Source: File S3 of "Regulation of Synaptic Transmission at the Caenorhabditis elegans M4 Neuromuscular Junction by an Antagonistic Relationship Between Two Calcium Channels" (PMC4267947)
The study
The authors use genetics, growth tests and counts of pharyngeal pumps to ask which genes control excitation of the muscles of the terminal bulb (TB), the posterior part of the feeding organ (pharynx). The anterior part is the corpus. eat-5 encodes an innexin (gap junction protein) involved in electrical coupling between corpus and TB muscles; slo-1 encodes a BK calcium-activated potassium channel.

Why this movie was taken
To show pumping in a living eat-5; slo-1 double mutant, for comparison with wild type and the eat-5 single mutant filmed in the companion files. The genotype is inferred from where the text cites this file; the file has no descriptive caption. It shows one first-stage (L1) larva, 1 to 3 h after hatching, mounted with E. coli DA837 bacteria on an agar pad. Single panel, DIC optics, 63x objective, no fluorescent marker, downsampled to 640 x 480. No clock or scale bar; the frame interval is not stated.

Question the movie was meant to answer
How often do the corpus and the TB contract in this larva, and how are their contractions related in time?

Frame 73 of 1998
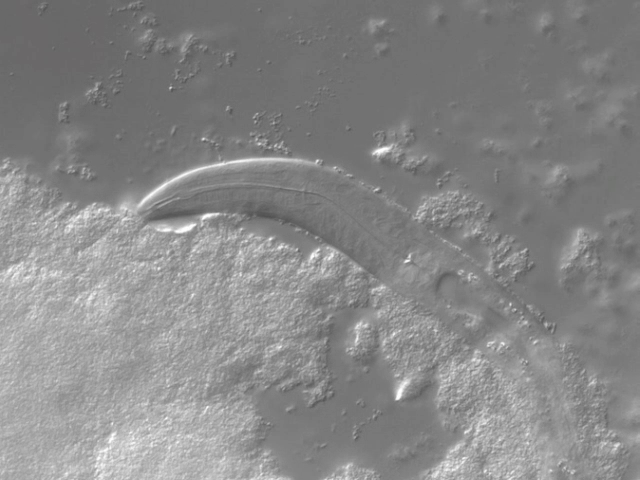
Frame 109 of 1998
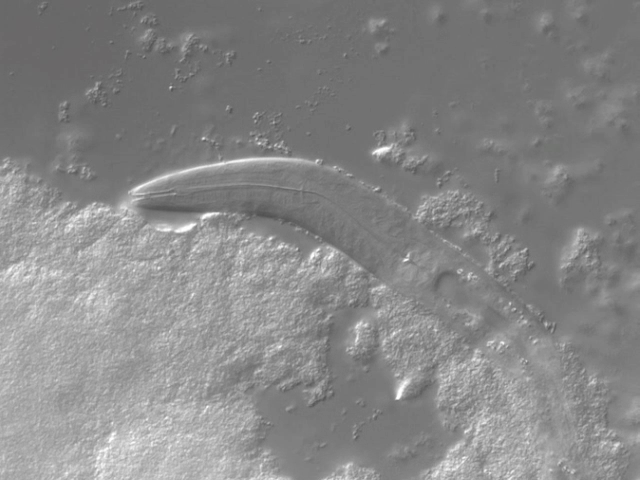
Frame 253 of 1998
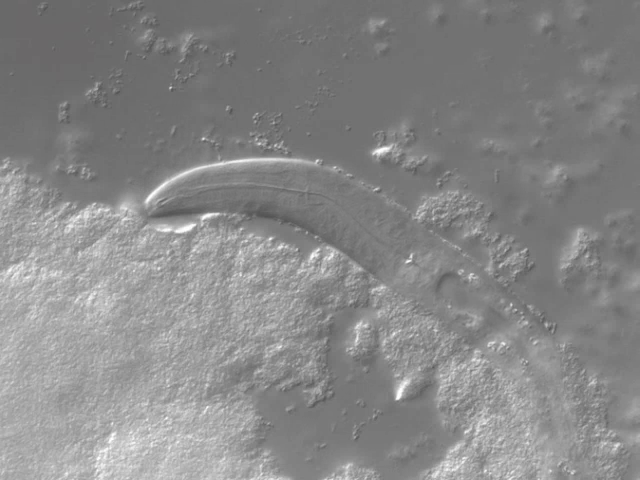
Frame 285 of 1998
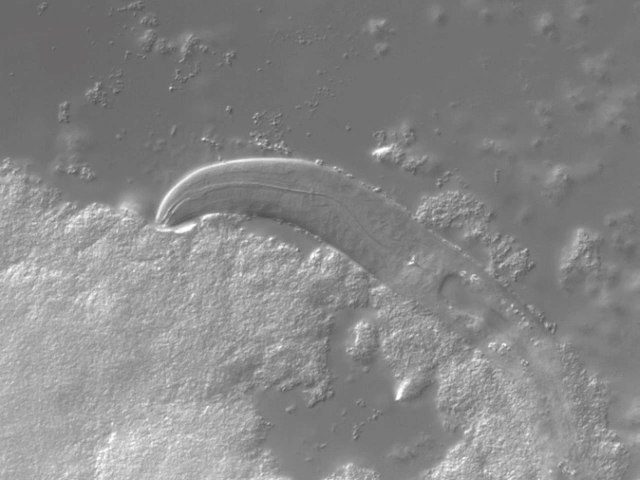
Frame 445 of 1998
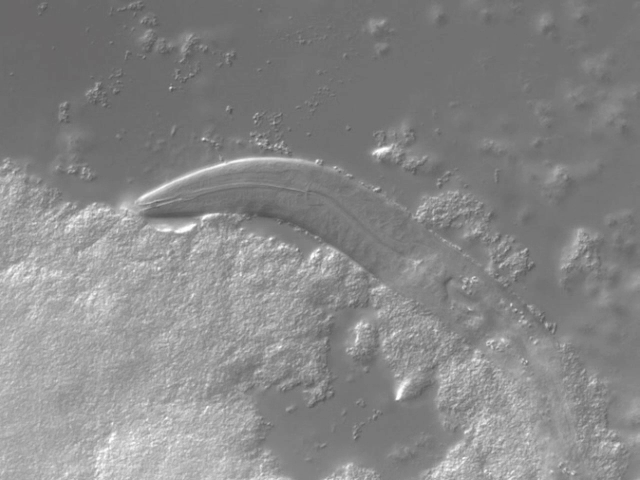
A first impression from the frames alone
The TB ignores every corpus pump that comes soon after another: transmission looks interval-dependent. Sorting the logged corpus openings by the gap since the previous one gives a sharp split. About 15 pumps came 24 frames or less after another corpus pump (97, 273, 397, 505, 529, 549, 637, 705, 729, 781, 1037, 1061, 1225, 1361, 1553), and the TB followed none of them. All 15 TB contractions paired with a corpus opening had a logged gap of at least about 28 frames. Above that gap the outcome is mixed (about 15 followed, about 10 missed, for example 817, 861, 1093, 1129, 1173). The background predicts failures but not a rate filter. The residual corpus-to-TB path, or M4 input onto it, may need a long recovery time. This is a post hoc sort of counts from views 4 frames apart, so unlogged openings could shift the gaps.

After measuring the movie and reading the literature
Rear throat bulb skips closely spaced pumps
In one worm larva whose front and rear feeding muscles are poorly coupled, the rear bulb contracted with none of 17 clear front pumps that came soon after another but with about two thirds of those that came after a longer pause; in the one normal larva filmed it contracted on nearly all pumps.

The tests that would settle the cause (paced pumping, several larvae, M4 recording) cannot be run on these films, so what follows is a real pattern in one animal with an untested mechanism.

In the wild-type pharynx the corpus and terminal bulb (TB) contract together. Without the innexin EAT-5 most corpus pumps leave the TB still, and loss of slo-1 is said to let the M4 neuron excite the TB independently. The first reader noticed that in the eat-5; slo-1 larva the TB ignored corpus pumps coming soon after another.

Rescoring every fourth frame supports that. I found 21 TB contractions. Of clear corpus openings, 0 of 17 with a gap of 24 frames or less were paired with one, against 17 of 25 with longer gaps. Adding faint openings gives 1 of 22 against 19 of 29.

The obvious objection is that the TB has just contracted. That covers 11 of the 17 failures. With no TB contraction for 30 frames or more the counts are 0 of 6 against 17 of 25; a shuffle respecting TB refractoriness rarely or never reproduced the split, and corpus gap predicts better than time since the last TB contraction. Six events is few, so refractoriness is weakened, not excluded. Wild type shows no limit: 87 of 93 short-gap pumps had a TB contraction. In eat-5 all four TB contractions followed gaps of 36 or more, but the original cut is not significant (p=0.14).

Two findings change the interpretation. First, 17-20 of 21 TB contractions coincide with a corpus opening, against 6-7 expected, but which starts first is below the sampling step. Paired pumps are also followed by quick extra corpus pumps, so common drive after a pause remains possible. Second, a posterior isthmus wave follows the TB contractions (clear score in 19 of 21, weak in two) and none of 13 isolated unpaired pumps, likewise 4 of 4 in eat-5. In wild type it follows a fifth of pumps. The gate may sit at recruitment of M4 or the isthmus. Against that, 15 of 21 wild-type waves followed gaps of 20 frames or less.

I found no interval analysis in the text, Figures 1-2 or SI that I read. The source notes that slow-pumping eat-2 and eat-18 suppress eat-5, which a rate filter could explain. The nearest opened result is that slow-pumping mutants follow more pumps with peristalsis. The original eat-5 paper could not be read, so novelty is uncertain.

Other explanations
1) Refractoriness of the TB or peristalsis after its own contraction as the whole story (0.25). For: 11/17 short-gap failures directly follow a TB contraction; TB intervals never <36 here, and wild-type wave intervals never <32. Against: 0/6 paired outside that window (529, 549, 729, 1061, 1553, 1853; 529 and 549 belong to one run), permutation and logistic fit. The predictors are correlated and six events is few, so it is not excluded.
2) Burst onset or common drive (0.3): after a pause corpus and posterior pharynx are excited together, then quick extra corpus pumps follow. For: next gap median 16 frames after paired and 36 after unpaired pumps (<=24 in 11/17 versus 6/26); same tendency in wild type (16 versus 20); TB onset often not after the corpus. Against: 8 long-gap pumps had no TB; the slight TB centroid lag in 7/9 quiet events. Correlation cannot separate this from a filter.
3) Sampling or scoring artefact (0.05). Only every 4th frame; in wild type 96/99 TB contractions had a detected corpus opening, but corpus openings late in this movie are faint, so losses there may be higher.
4) TB independent of the corpus, as the text implies (<0.05 in this larva). Against: coincidence 20/21 (strong 17/21), shift maxima 14 and 13. For: four TB events with weak or no corpus opening.
5) TB event evoking the corpus pump: timing does not exclude it; random posterior events should also land soon after corpus pumps, and 0/17 strong (1/22 full) did.

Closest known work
PMC6499512 (opened, passages), nearest: in L1s 14% of wild-type pumps (218/min) are followed by peristalsis, 59-86% in slow eat-2 mutants, 100% with arecoline. Same: slower pumping goes with a larger fraction of pumps engaging the posterior isthmus. Differs: between genotypes and drugs, attributed to cholinergic spillover, EAT-5 intact. Left as new: pump-by-pump dependence on the preceding corpus interval within one EAT-5-lacking larva, and TB contractions occurring together with the isthmus wave.
PMC4267947 (source, opened): eat-2/eat-18 suppress eat-5; no interval analysis found.
PMC3920094 (review, passages): eat-5 pumping asynchronous; no interval rule in the passages returned.
PMC4585839 (passages): optogenetic pacing up to 7 Hz; no corpus-TB block in the passages returned.
PMC4791602 (passages): nearly simultaneous corpus and TB contraction; peristalsis after about one in four pumps.
PMC2120886 (original eat-5 paper, Starich 1996): NOT readable; may describe rate-dependent synchrony. Chiang 2006 not found. Both could remove the novelty.

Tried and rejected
Registered-residual TB score on main flagged no events because body motion inflated its noise; replaced by grinder kymograph and crops. Extra TB candidates in eat-5 at 1677, 1805, 1893, 1997 rejected by eye: the grinder does not turn. TB template hits at 725-737 and 1449 in main are drift. The idea that wild-type peristalsis shows the same corpus-gap cut was tested and fails (only weakly longer gaps, p=0.03 by eye, 0.06 automatic). Automatic isthmus threshold on main flagged nothing; replaced by a profile template built from the TB events themselves, which favours finding the wave after them, though it is also visible in the crops. Frame interval is not stated, so I give frames only.

